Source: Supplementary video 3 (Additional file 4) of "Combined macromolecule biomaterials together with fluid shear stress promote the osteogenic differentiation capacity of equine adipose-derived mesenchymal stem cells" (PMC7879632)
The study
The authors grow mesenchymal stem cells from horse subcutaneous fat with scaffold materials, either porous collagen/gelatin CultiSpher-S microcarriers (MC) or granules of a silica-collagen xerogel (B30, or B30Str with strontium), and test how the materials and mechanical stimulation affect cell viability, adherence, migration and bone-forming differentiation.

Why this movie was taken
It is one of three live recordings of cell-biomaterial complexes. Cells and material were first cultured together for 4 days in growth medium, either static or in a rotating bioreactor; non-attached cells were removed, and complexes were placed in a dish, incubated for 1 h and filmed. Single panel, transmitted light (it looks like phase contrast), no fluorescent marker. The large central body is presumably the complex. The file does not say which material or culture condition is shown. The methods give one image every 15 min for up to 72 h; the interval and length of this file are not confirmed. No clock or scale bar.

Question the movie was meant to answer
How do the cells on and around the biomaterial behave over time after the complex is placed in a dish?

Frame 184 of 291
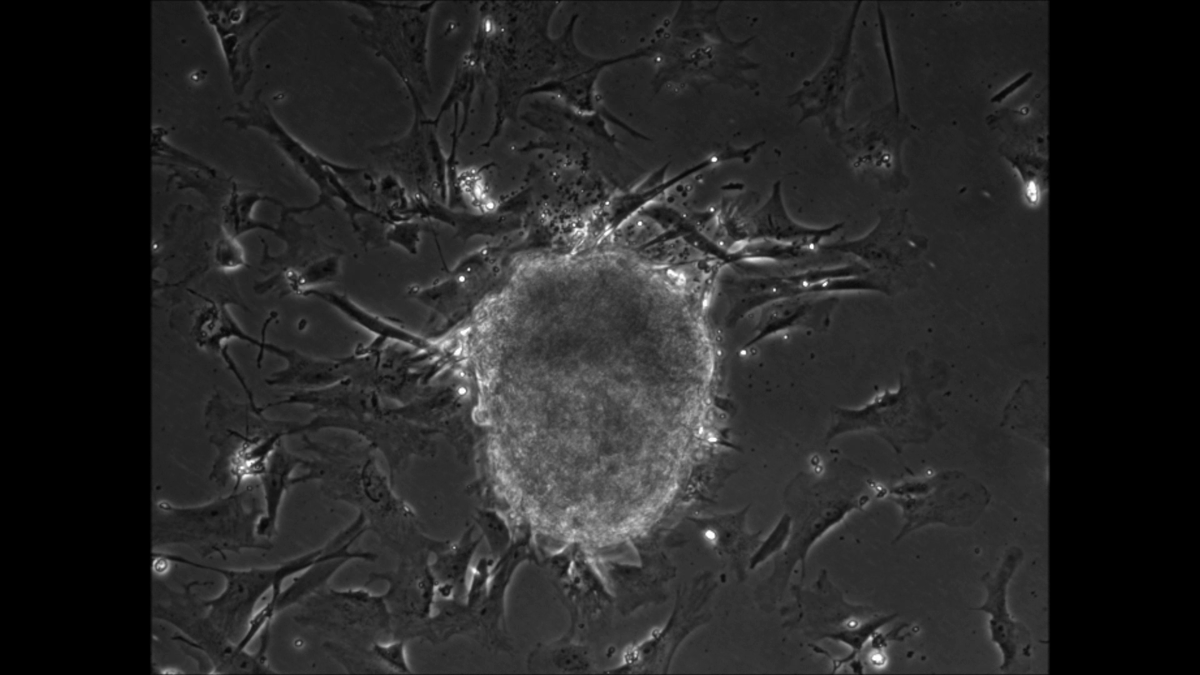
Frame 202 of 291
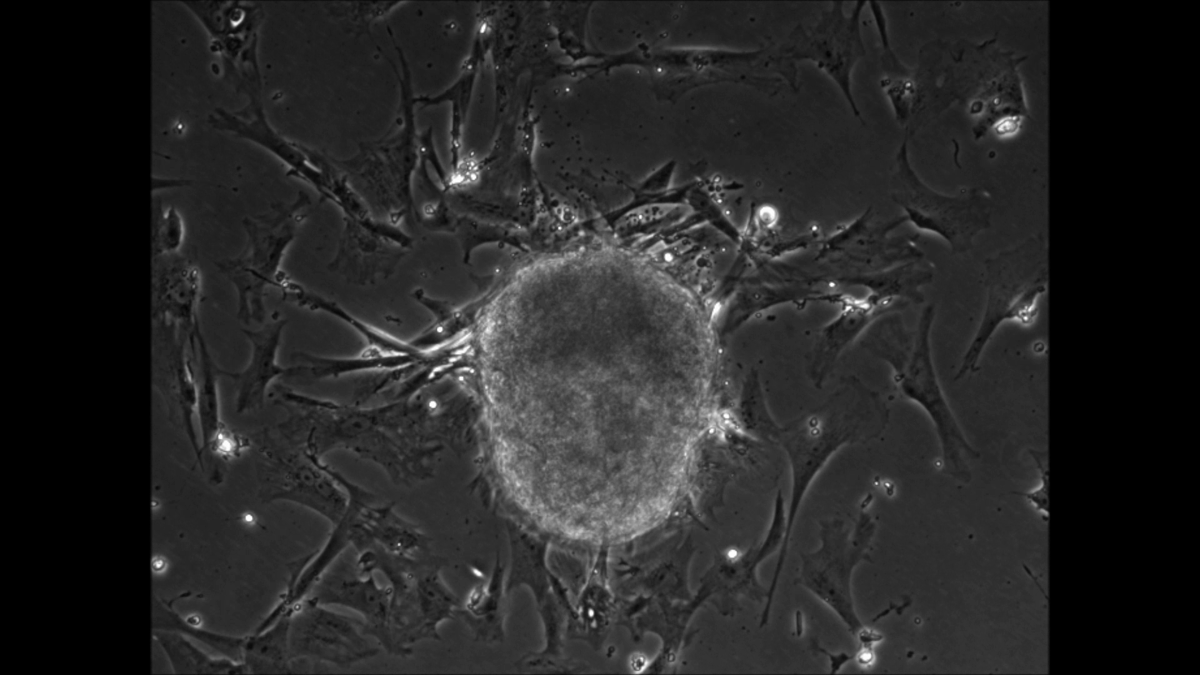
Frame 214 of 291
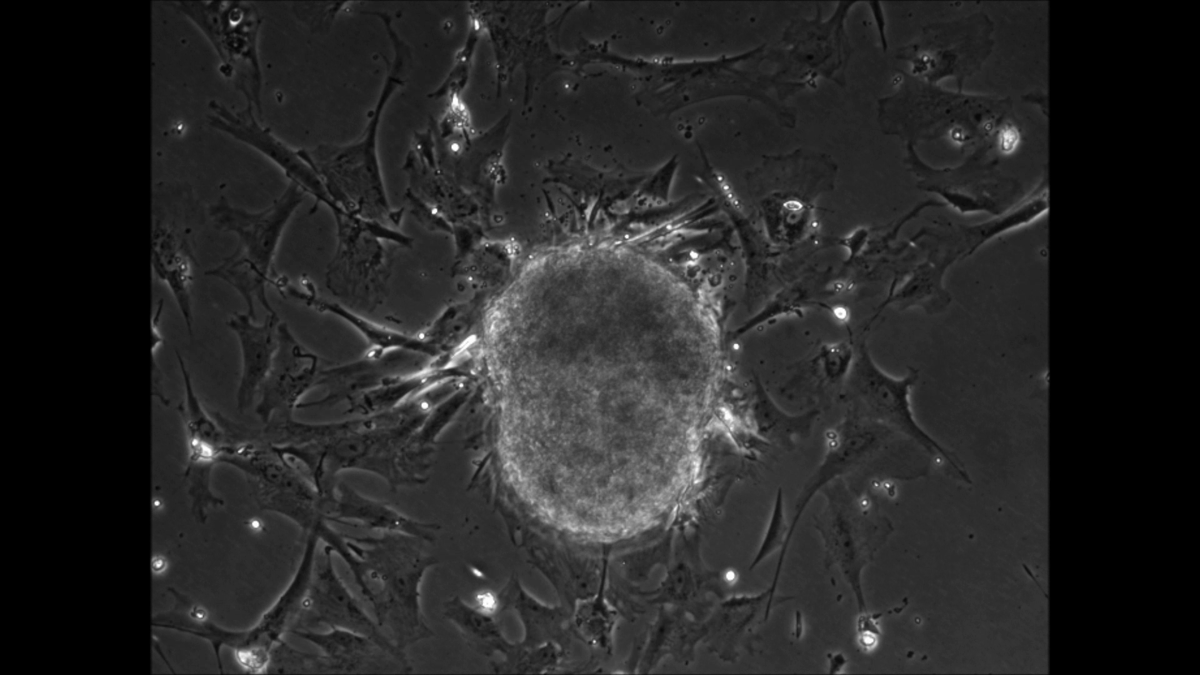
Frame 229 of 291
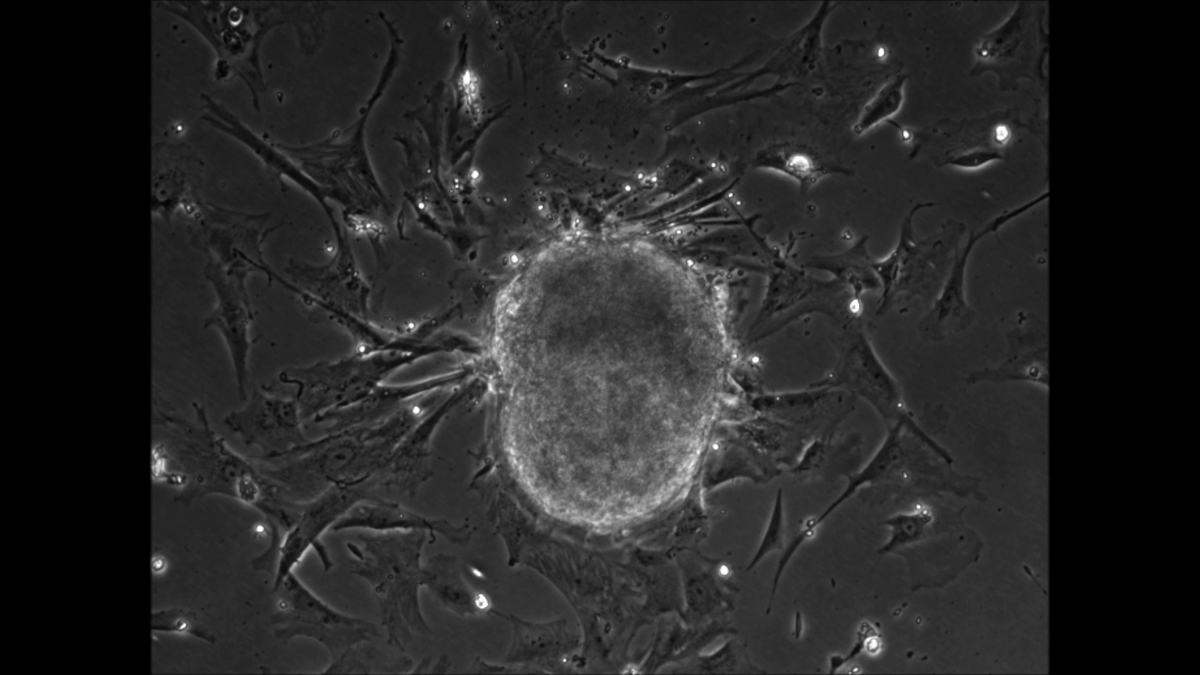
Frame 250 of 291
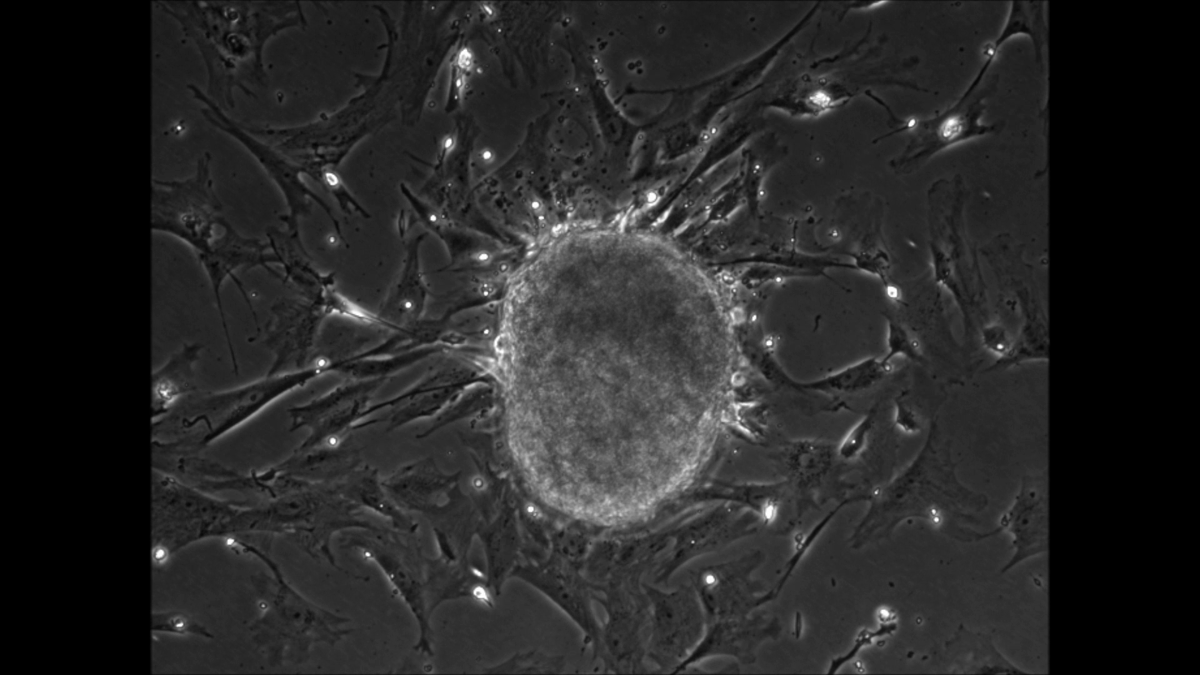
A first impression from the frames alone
The particle moves away from its most conspicuous taut bundle and toward the side where links are failing. Seen: bright cells converge on the left margin from about frames 182 to 250, yet the particle continues toward the right. The right side was more sparsely populated early and opens a gap near frame 250. Inference: visible tautness is a poor guide to net force. The left bundle may be a passively stretched brake, while traction comes from the upper right outgrowth or from cells underneath. Alternatively, released left anchors allow stepwise recoil. This is separate from the fact of movement: it asks who drives it.

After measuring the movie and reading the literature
Scaffold creeps away from its stretched cell bundle
In one recording, a cell-coated scaffold grain creeps up and to the right while a conspicuous cell bundle stretches off its left side, but the movie cannot show who pulls, and only one of five bursts of movement came with a visible loosening of a left-hand strand.

No test in this file can measure force: traction mapping, cutting and a view of the underside are all missing. The one runnable test, whether steps follow releases, went mostly against the release idea. The cause is therefore untested.

What is seen is movement. The grain's texture and edges shift right and slightly up while dish specks stay still. In the claimed window 34 of 36 steps go right. The recording has 97 distinct images, each held for three frames, and shows one particle.

The grain does move away from its most conspicuous bundle. Left cells converge and brighten, peaking at frames 195-225, yet rightward speed is 1.29 pixels per image, much as before the bundle formed (1.21), then 0.60 at 228-246. It is fastest, 3.17, at 270-288, after the bright focus dispersed, but left strands are still attached and radially aligned then. So the direction claim holds.

The claim that it heads where links are failing is narrower. A gap opens on the right and one link is interrupted at 255 and re-made at 258, but the right flank gains cells across the window, from 0.30 to 0.68 coverage by 231-249. The heading is 23-32 degrees above rightward, toward top and upper-right outgrowth.

Release does not explain the pace. Steps of at least 2 pixels fall in five bursts. Only one, 249-255, shows a clear left-strand release, and two of its three steps come before it. No left release was seen in three others; one was not viewed image by image. Loss of left brightness does not match speed at any tested lag. Near-west patches move outward before 249 and with the body at 249-258, so "passive" is neither shown nor excluded.

The upper right is a reasonable but unproved driver: top alignment rises late, yet upper-right and right alignment are weak during the fastest run and coverage does not predict direction. Underside cells or rolling remain open, since interior patches move non-rigidly.

There is no independent replicate: Additional file 3 is the same grain earlier, with almost no horizontal movement. The source paper's live-imaging text and Fig. 1 report outgrowth and area, not displacement; Figs 2-3 show differentiation. Cells moving gelatin microgel aggregates are already published. What is left is one modest case where bundle appearance and heading disagree.

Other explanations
(1) Left bundle is a brake and its releases gate travel: about 20%. For: at 249-255 a strand thins, then leaves the body, and speed is 0.14, 2.25, 0.89 px/image before, during and after. Against: 1 of 5 bursts only; two of that burst's three steps (249, 252) precede the visible release, and speed drops to 0.76 after it; loss of W brightness does not match speed at any lag from -2 to +2 (r from -0.20 to 0.10, null fractions 0.38-0.93); W brightness versus rightward speed r = -0.37 (null 0.50) and 0.00 within 183-249; left strands remain attached during the fastest run.
(2) Purely passive stretched left cells: about 20%. For: near-west patches move with the body during 249-258, +1.45 +/- 0.62. Against: they move outward over 183-249, -1.15 +/- 0.23; 258-291 neutral, 0.00 +/- 0.37. Patch choice may bias this.
(3) The 249-255 burst comes from the right side: about 30%. The right link is also changing then.
(4) Stage drift or splice: under 2%.
(5) Brightness is cell thickness or height, not tension: about 50%, compatible with the best explanation.
(2), (3) and (5) overlap with others, so figures do not sum to one.

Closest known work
Nearest: PMC13248798 (opened): adherent cells move growing cell-gelatin-microgel aggregates on a dish; translation is attributed to substrate-attached cells and rotation to cells attached only to microgels. Same: gelatin-type particle moved by attached cells (material here is not stated). Left as new: one large grain whose heading is opposite to its most visible bundle; not in the passages read. PMC6364505 (opened): Dictyostelium groups collectively transport much larger objects; differs in being amoebae under chemoattractant guidance. PMC11285874 (opened): cell motions and traction in confined spreading aggregates on compliant gels; no grain. PMC3523968 (abstract only): tail detachment then advance in a single-cell model. Spontaneously moving spheroids are a lead from memory; searches did not find a paper.

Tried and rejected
Threshold centroid: contaminated by flanking cells, giving a false leftward dip at about frames 190-215; replaced by texture and edges. Sector brightness and coverage against velocity, 32 tests: SE brightness versus rightward speed r = 0.52 (null 0.06); some E, S and SE correlations with upward speed fall at null 0.00, but these are slow trends, uncorrected. Net coverage vector versus vertical speed r = -0.81, opposite to a simple pull. Loss of left brightness as predictor of speed: no lag works. A step at frame 144 (3.4 right, 5.0 down, static background) coincides with rearranging top strands but lies outside the claimed window and no clear break was identified. My first version called the left release a 55% brake; the burst count lowered it.

